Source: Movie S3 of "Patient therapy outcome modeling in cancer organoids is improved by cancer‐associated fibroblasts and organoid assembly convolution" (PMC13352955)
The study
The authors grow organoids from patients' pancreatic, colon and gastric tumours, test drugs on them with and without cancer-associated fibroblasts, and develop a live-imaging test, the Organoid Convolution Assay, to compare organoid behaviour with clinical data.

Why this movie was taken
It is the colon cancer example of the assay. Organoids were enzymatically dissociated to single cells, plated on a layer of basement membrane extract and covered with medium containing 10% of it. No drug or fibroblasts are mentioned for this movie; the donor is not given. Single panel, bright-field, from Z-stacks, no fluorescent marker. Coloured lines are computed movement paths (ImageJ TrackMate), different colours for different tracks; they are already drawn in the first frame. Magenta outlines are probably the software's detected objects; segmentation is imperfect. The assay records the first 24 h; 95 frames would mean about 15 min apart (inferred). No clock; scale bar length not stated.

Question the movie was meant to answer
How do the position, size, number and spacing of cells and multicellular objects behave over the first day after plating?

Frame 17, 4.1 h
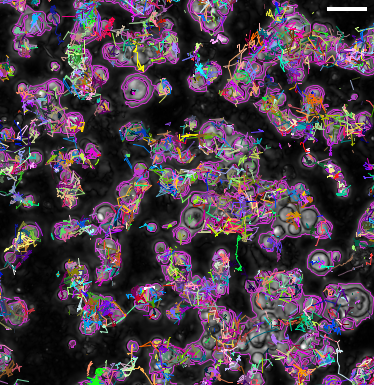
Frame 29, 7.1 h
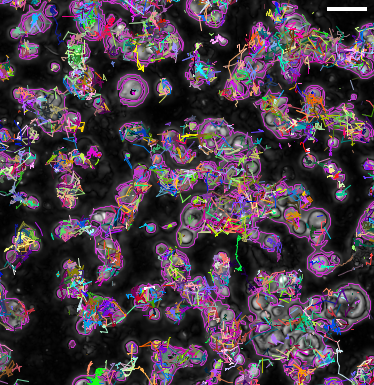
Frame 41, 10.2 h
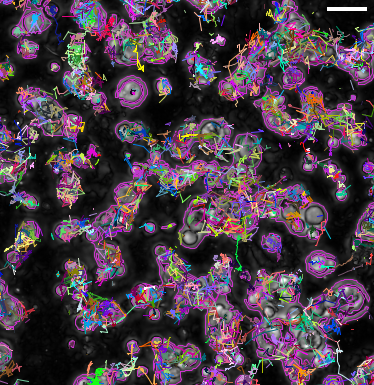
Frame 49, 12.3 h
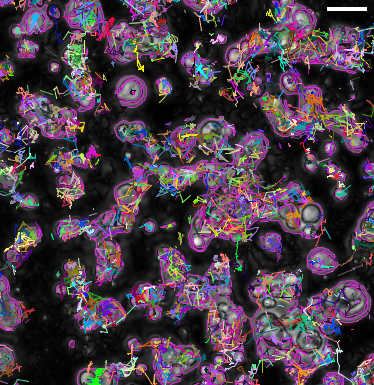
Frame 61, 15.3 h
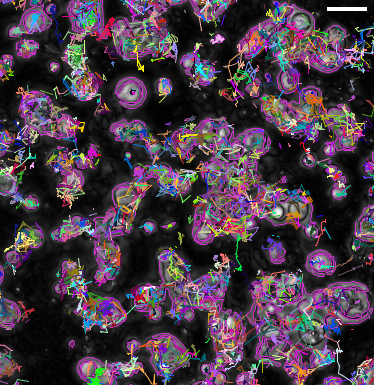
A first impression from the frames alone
One sphere collapses, regains a smooth rim, then collapses again about 15 h later. Seen: the sphere is smooth-rimmed to about 2.8 h and a bright crescent by about 3.1 h. A smooth ring of similar size is back by about 5.4 h and is lost again between about 18.1 and 18.9 h, leaving a dim disc. Neighbouring spheres stay sharp. Known: epithelial cysts can inflate, rupture and reseal, and this is reported for pancreas and bile-duct cancer organoids. Inference: a fluid-pumping cyst already works hours after a nominal single-cell dissociation, so it either survived digestion or assembled very fast. The first recovery took about 2 h and the second did not occur by the end, so its wall may have lost the ability to reseal. Overlays and crowding make continuous identity of the object uncertain.

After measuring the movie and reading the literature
A sphere breaks up, re-rounds, then fades
One small sphere in a colon-cancer culture turns into a bright crescent, a ring with a granular core appears in its place, and some 50 frames later that ring fades without shrinking; whether this is a dying, ballooning cell or a tiny leaking vesicle cannot be decided from this movie.

What cannot be tested comes first: there is no dye, membrane label, tracer or raw Z-stack, so the cause of this event stays inferred, and it rests on one object (1 of 12 large rings here; 0 of 16 and 0 of 11 ring tracks in the other two movies).

The sequence itself is largely real. With overlays filled in, a smooth sphere of radius about 11 px is clear to frame 11, lengthens at 12, breaks at 13 and becomes a bright crescent until 21. A ring of the same radius is back at 22, firm at 26, and lasts to 72; it is gone by 74. Ring scores at these stages lie well above random positions (95th percentile 4.2). Focus is steady. Identity through the ringless frames is inferred from position.

Two parts of the first account need correction. The returned object is different, darker and with a granular core. And the second event is not a collapse: the rim goes but the boundary stays at 13-16 px, while the inside becomes darker than the crowd around it, perhaps a cavity with debris. Neighbours also do not all stay sharp.

Scale helps less than hoped. If the 20 um bar of Fig. 4B applies, the diameter is about 11 um, near single-cell size; yet the authors count anything above 9.5 um as a small organoid, and typical round bodies here are half as wide.

The other movies cut both ways. For death: a sphere of the same size in the pancreatic movie becomes a crescent-shaped ghost between frames 26 and 27, and three bodies in the gastric movie balloon into transparent sacs. Blebbing followed by ballooning is published. Against it: that pancreatic ghost never rounds up again, and in the gastric movie a bright crescent forms around a growing vacuole in an intact aggregate; a ring with a core also forms in a pancreatic clump that goes on rearranging. So the shapes do not identify death.

I lean to cell death with ballooning (about 42%), over a tiny vesicle that opens and re-inflates (about 25%), a change of object or focus (about 18%) and a cell-in-cell event (about 12%). Fluid pumping, rupture and loss of resealing are untested.

The source text and the figures I opened do not describe this; Fig. 4, its only main figure of the assay, has no colon frames. Inflation and collapse is known in larger organoids. The value is modest: a single unlabelled example of known kinds of behaviour.

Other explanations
1) Tiny vesicle or lumen that opens, re-inflates and fails (the first reader's idea in reduced form), about 25%. For: same radius before and after; slight widening before the second loss; crescent-to-ring vacuole growth in S2 and ring-with-core in S1; above the authors' 9.5 um organoid cut-off. Against: no deflation at the second loss; steady dimming; core rather than clear lumen. Fluid pumping and resealing are untested. 
2) Different object, focus shift or overlay effect, about 18%. For: frames 14-19 have no ring, 48% of pixels hidden, many other rings flicker (gaps up to 9 frames). Against: focus steady, centre within a few px, crescent far brighter than a defocused ring. 
3) Cell-in-cell (entosis-like), about 12%. For: crescent then concentric inner body of about 13 px. Against: abrupt onset; no engulfed neighbour could be traced. 
4) Division or rearrangement of a small clump, about 3%: elongation at frame 12, but no lasting daughters seen.

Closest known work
PMC7903752 (opened): nearest for the interpretation. Pancreas and cholangiocarcinoma organoids inflate, suddenly collapse to about initial size and expand again; rupture model. Differs: multicellular organoids with measured lumen and real deflation; here about 11 um, one object, no deflation at the end. 
PMC5216131 (opened): nearest for the shapes. Time-lapse of apoptotic blebbing progressing to swelling and ballooning through DFNA5 (GSDME). Differs: macrophages and 293T with inducers; here no marker. 
PMC8720079 (opened): GSDME membrane permeabilisation in secondary necrosis. PMC9047449 (opened): label-free apoptosis (shrinkage) versus necrosis (swelling). 
Not opened, abstracts only: PMC10907354 and PMC9102690 on entosis; PMC11269295 on lumen formation. 
Left as new: only one unlabelled example at near single-cell size.

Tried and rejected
Global focus loss or splice at frames 12-14: rejected. Second event as deflation: rejected by radial profile, boundary stays at 13-16 px. My first claim that death was clearly favoured (60%) was lowered after S1/S2 showed crescents and rings-with-core in aggregates that stayed intact or kept rearranging, and a lysed sphere that never returned. My claim that a persistent disc remains was narrowed: its inside is darker than the neighbours and may be a cavity. First-pass control tracks in a check were unreliable for three spheres and are not used as negatives; a check returned no output and was replaced by a check. Isolated dips of target score (frames 25, 37) are fit or focus failures. The ring finder is sensitive to the target but splits it into two tracks, so counts are approximate.

